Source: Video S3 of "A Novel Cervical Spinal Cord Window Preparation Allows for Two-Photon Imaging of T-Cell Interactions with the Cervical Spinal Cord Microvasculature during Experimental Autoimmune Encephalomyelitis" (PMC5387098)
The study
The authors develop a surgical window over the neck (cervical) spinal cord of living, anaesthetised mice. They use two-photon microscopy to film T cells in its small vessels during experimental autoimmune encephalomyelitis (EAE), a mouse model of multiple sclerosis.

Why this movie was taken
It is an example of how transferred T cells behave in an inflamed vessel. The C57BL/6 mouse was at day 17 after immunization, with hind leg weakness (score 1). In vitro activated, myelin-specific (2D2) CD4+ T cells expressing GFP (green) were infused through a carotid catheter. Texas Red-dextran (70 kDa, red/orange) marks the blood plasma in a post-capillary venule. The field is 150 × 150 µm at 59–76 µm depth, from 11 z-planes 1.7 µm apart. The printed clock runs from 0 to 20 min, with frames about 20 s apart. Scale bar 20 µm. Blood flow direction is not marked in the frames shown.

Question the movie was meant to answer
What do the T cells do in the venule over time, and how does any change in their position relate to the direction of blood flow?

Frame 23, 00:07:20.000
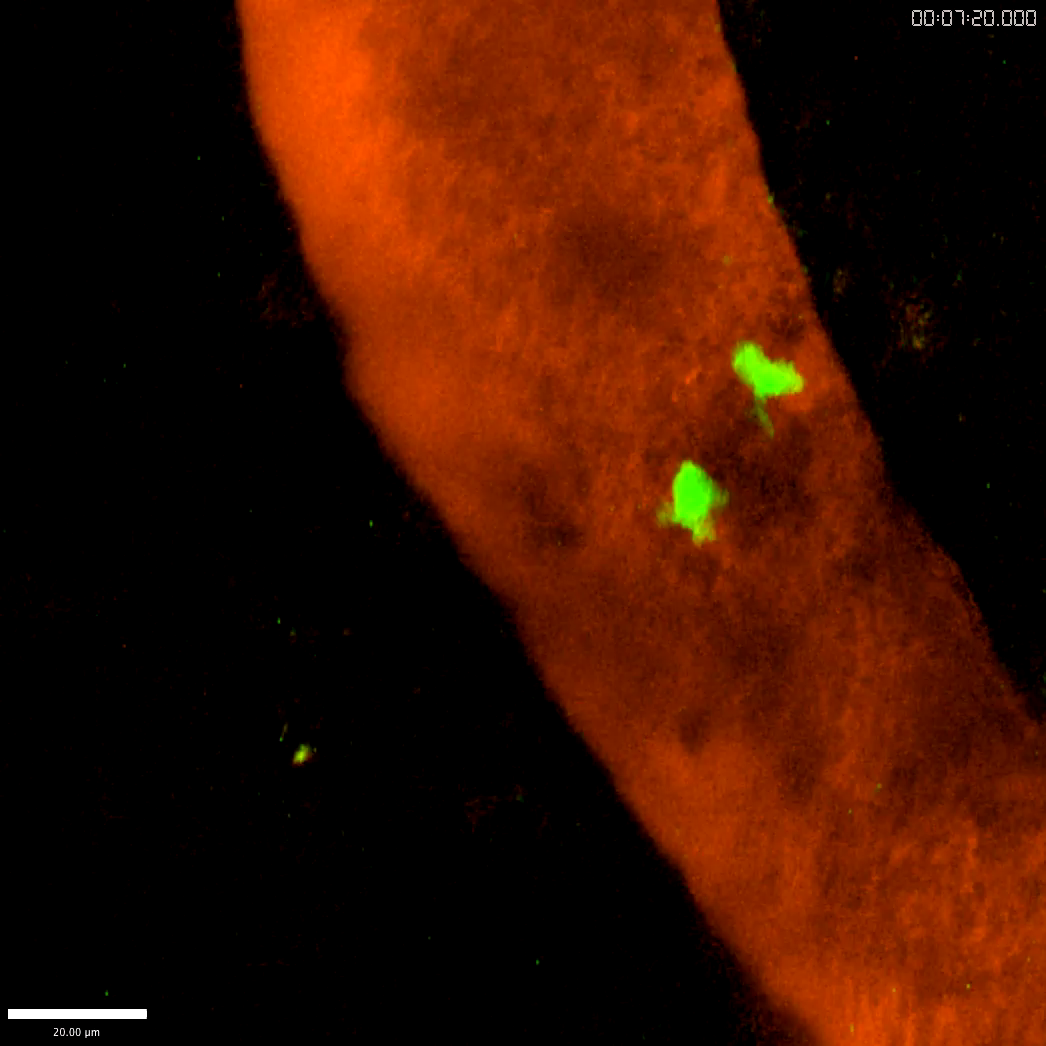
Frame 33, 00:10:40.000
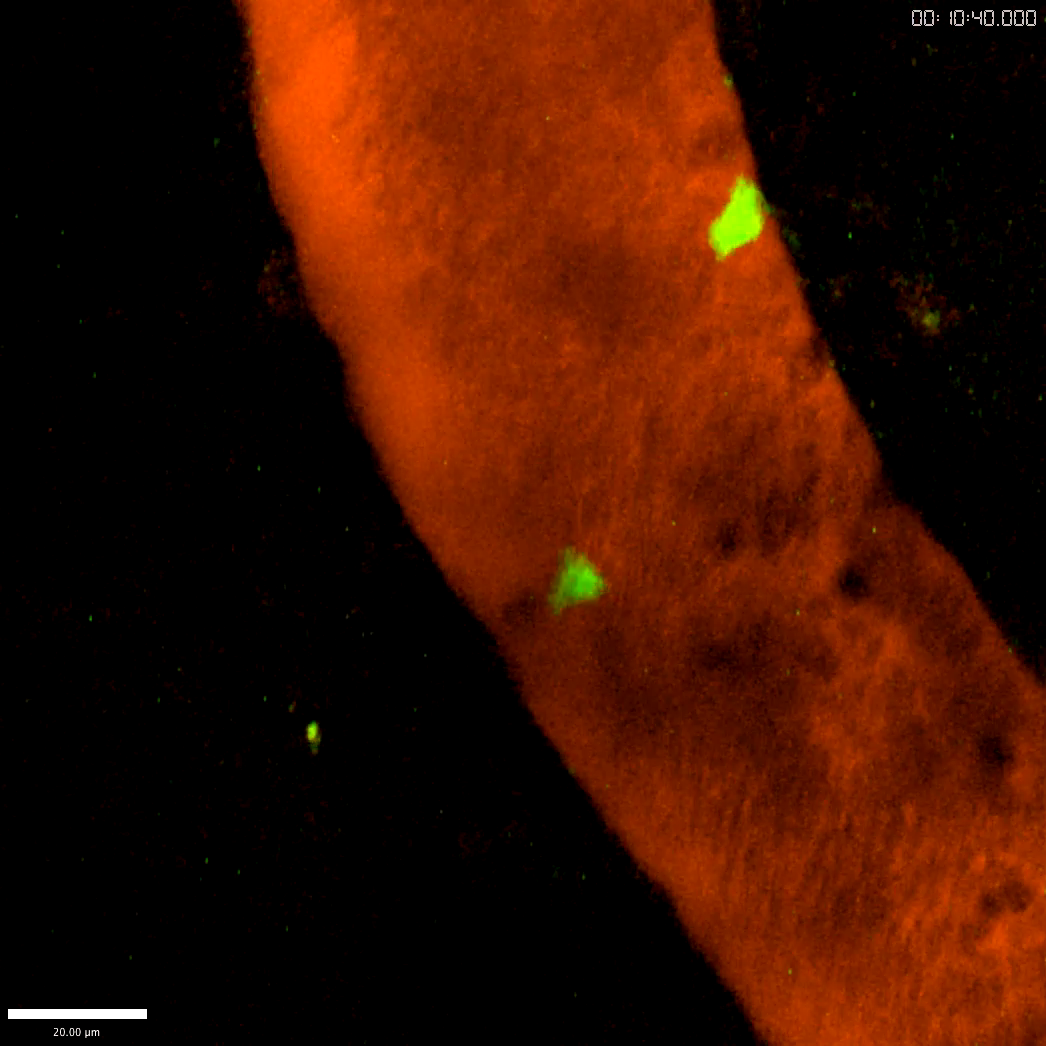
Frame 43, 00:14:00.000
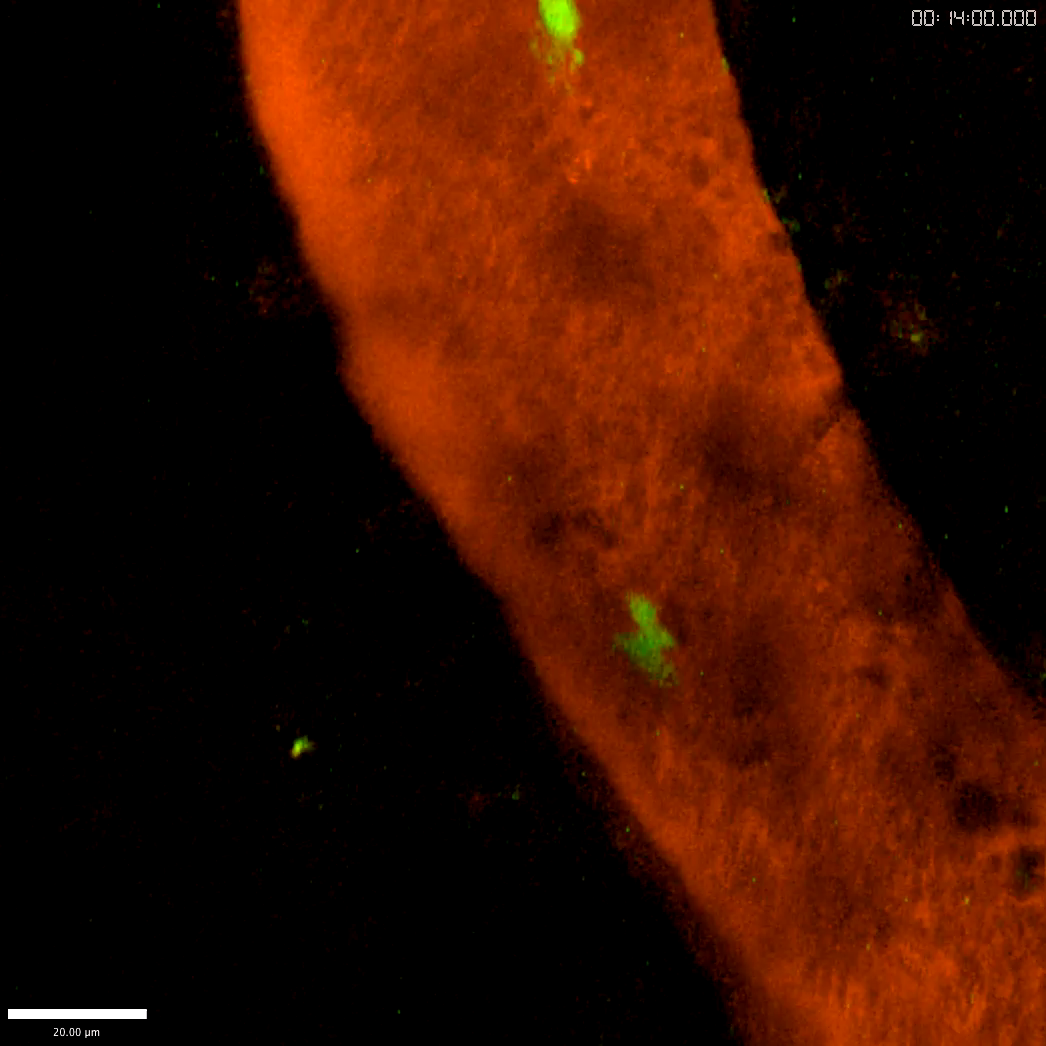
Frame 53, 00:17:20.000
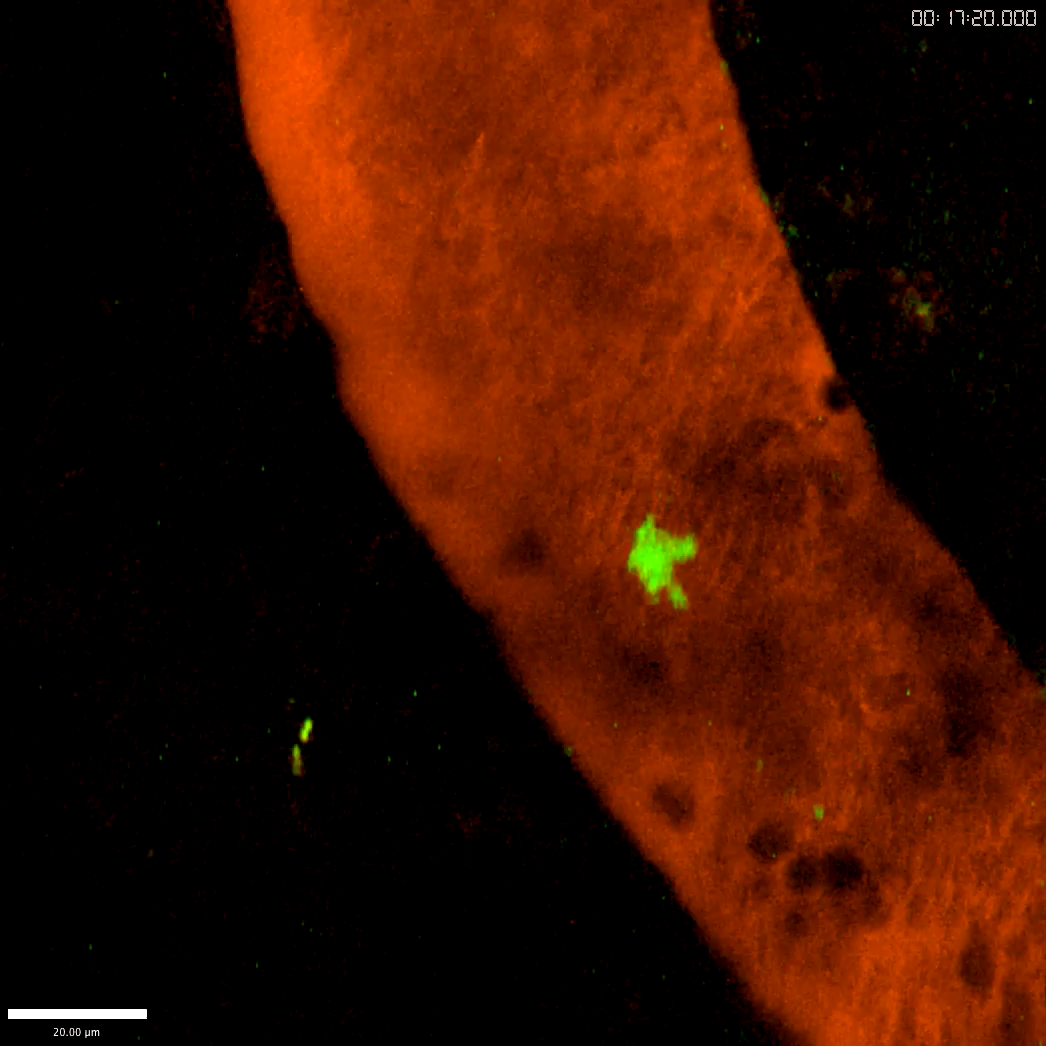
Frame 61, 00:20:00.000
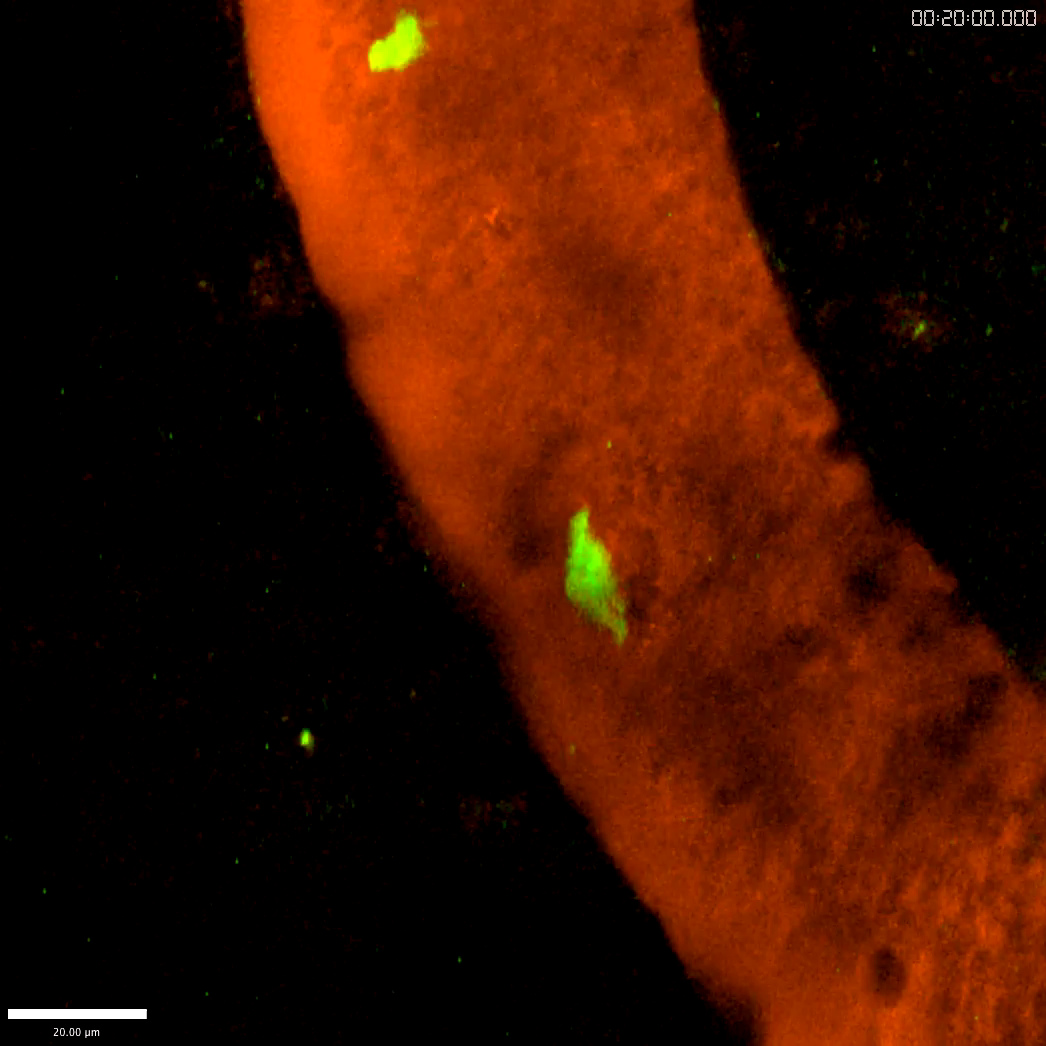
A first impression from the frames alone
A faint dye-free gap appears to creep about 50 µm along the bright-layer wall, lengthwise opposite to the departing T cell. Seen: a notch in the bright-layer margin at 11:20–12:20 is followed by a faint round gap just inside it at 13:00, and then by similar gaps successively further along at 14:40, 15:20 and 17:40. Joined up, these give roughly 50 µm in about 6 min (near 8 µm/min by the scale bar), well above tissue jitter. The notes do not describe this path. Inference: an unlabelled host leukocyte crawls along the endothelium one way while the GFP+ former margin cell crawls the other way along the axis at overlapping times. At least one of them is then against a steady flow. Known: T cells can prefer upstream crawling, and direction preference differs between leukocyte types and adhesion molecules. Caveat: the gap is low in contrast and the frames between sightings are not all shown.

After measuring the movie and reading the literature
Unlabelled gap moves downstream while T cell crawls upstream
In one inflamed spinal cord venule, one dye-free gap, probably an unlabelled white blood cell, creeps along the wall with the blood flow at about 9–10 µm per minute while one labelled T cell crawls the opposite way at about the same speed.

What cannot be tested here comes first. No label identifies the dye-free object, and without the raw z-stack its position inside the lumen is inferred. The idea that host cells and T cells follow different directional rules was tested by counting, and the counts went against it.

The movement itself is real. In the raw red channel a notch appears on the left wall at 11:20, is followed by a rounded gap inside the bright layer at 12:40, and that gap is present in 11 of 11 distinct frames to 16:00. Unrolled along the wall, it travels from 32 to 62 µm at 9.1 µm/min with 1.9 µm scatter; 0 of 500 shuffles of frame order did as well. Registration shifts were at most 1.7 µm, and another gap stayed put, so drift does not explain it. The gap carries no added green signal.

Some measurements weaken this. A first search that included the wall rim was no better than shuffles, so the depth band was chosen afterwards. Some early windows score as high, with little movement. Contrast is only 8–26%, width varies from 4 to 18 µm, and a possible continuation to 18:40 is too faint to claim.

Figure 6, the figure drawn from this movie, shows flow down the vessel. The gap thus moves with flow at 9.8 µm/min on the axis, and T cell 1 against it at 9.6 µm/min, at overlapping times. The gap's speed fits the paper's 8–15 µm/min definition of T-cell crawling. The best reading is one unlabelled leukocyte crawling on the wall; host origin is likely but unproven, and a cell pressing from outside remains possible.

The contrast does not generalise. Of 3 moving unlabelled tracks measured in this vessel, 1 goes downstream and 2 go upstream at about 3 µm/min, while 1 gap is stationary. The authors report T cell 1 going both ways and T cell 2 downstream. One opposite pair could easily arise by chance.

The nearest known work already shows host monocytes crawling with and against flow in spinal cord vessels in EAE (PMC5332504). Plasma dye is known to reveal unlabelled cells (PMC8341626), and opposite directions on different adhesion molecules are known mostly from in vitro work (PMC10651737). What is left as new is one simultaneous pair. In 0 of 4 other movies opened could a similar cell be tracked, though these were sampled by eye and poorly suited. The observation holds; its reach is small.

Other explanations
1. Separate gaps appearing in turn (about 6%). For: contrast only 8–12% at frames 46–48. Against: present in 11 of 11 frames 39–49 with 1.9 µm scatter; 0 of 500 shuffles as good.
2. Drift, breathing or focus artefact (about 2%). Against: shifts at most 1.7 µm in frames 39–49, and another gap at s about 90 stays put. Wall jitter did defeat the first search.
3. A cell outside the lumen, or an endothelial bulge, pressing on the wall (about 8%). For: begins as an edge notch and ends as a slit on the wall. Against: in between it is a round gap 7–11 µm inside the edge. The test needs the z-stack.
4. Dextran boundary or red-cell clump (about 4%). Against: rounded, cell-sized, wall-following.
5. An unlabelled transferred 2D2 cell in place of a host cell: part of the main reading; cannot be separated without a marker.

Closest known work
Nearest, PMC5332504 (opened at passages): CX3CR1-GFP monocytes crawl with and against flow in spinal cord vessels in EAE; about 20% against flow before disease, about 35% at peak. Same: host leukocytes crawling both ways in this disease and organ. What is left as new: one unlabelled gap and one transferred T cell moving opposite ways in the same vessel at the same time.
PMC5387098 (source; opened): labelled T cells both ways in this vessel; no unlabelled cells found in the passages.
PMC8341626 (opened at passages): Texas Red-dextran negative contrast shows unlabelled cell motility. Same principle; bone marrow and lymph node.
PMC10651737 (opened at passages): review; T cells upstream on ICAM-1, neutrophils downstream, T cells downstream on VCAM-1; mostly in vitro. A possible, untested reason.
PMC6527389 (opened at passages): CD4 T cells upstream on ICAM-1, downstream on VCAM-1, in vitro.
PMC4007766 and PMC10503216 (abstract openings only): ICAM-2 and neutrophil crawling.

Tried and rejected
Path search including the outer wall rim: no better than shuffles; replaced by a 3.5–13 µm band chosen afterwards. Phase-correlation registration failed to run; replaced by silhouette matching. The extravascular speck jumped too much between frames to be the sole reference. Drift and duplicate frames as the cause: rejected. The continuation to 18:40: not kept as a claim, because frame 50 is weak. Type-specific direction: counts went against it. S5 and S7: no clear crawler. Searches found no paper on unlabelled crawlers beside labelled T cells in EAE venules.

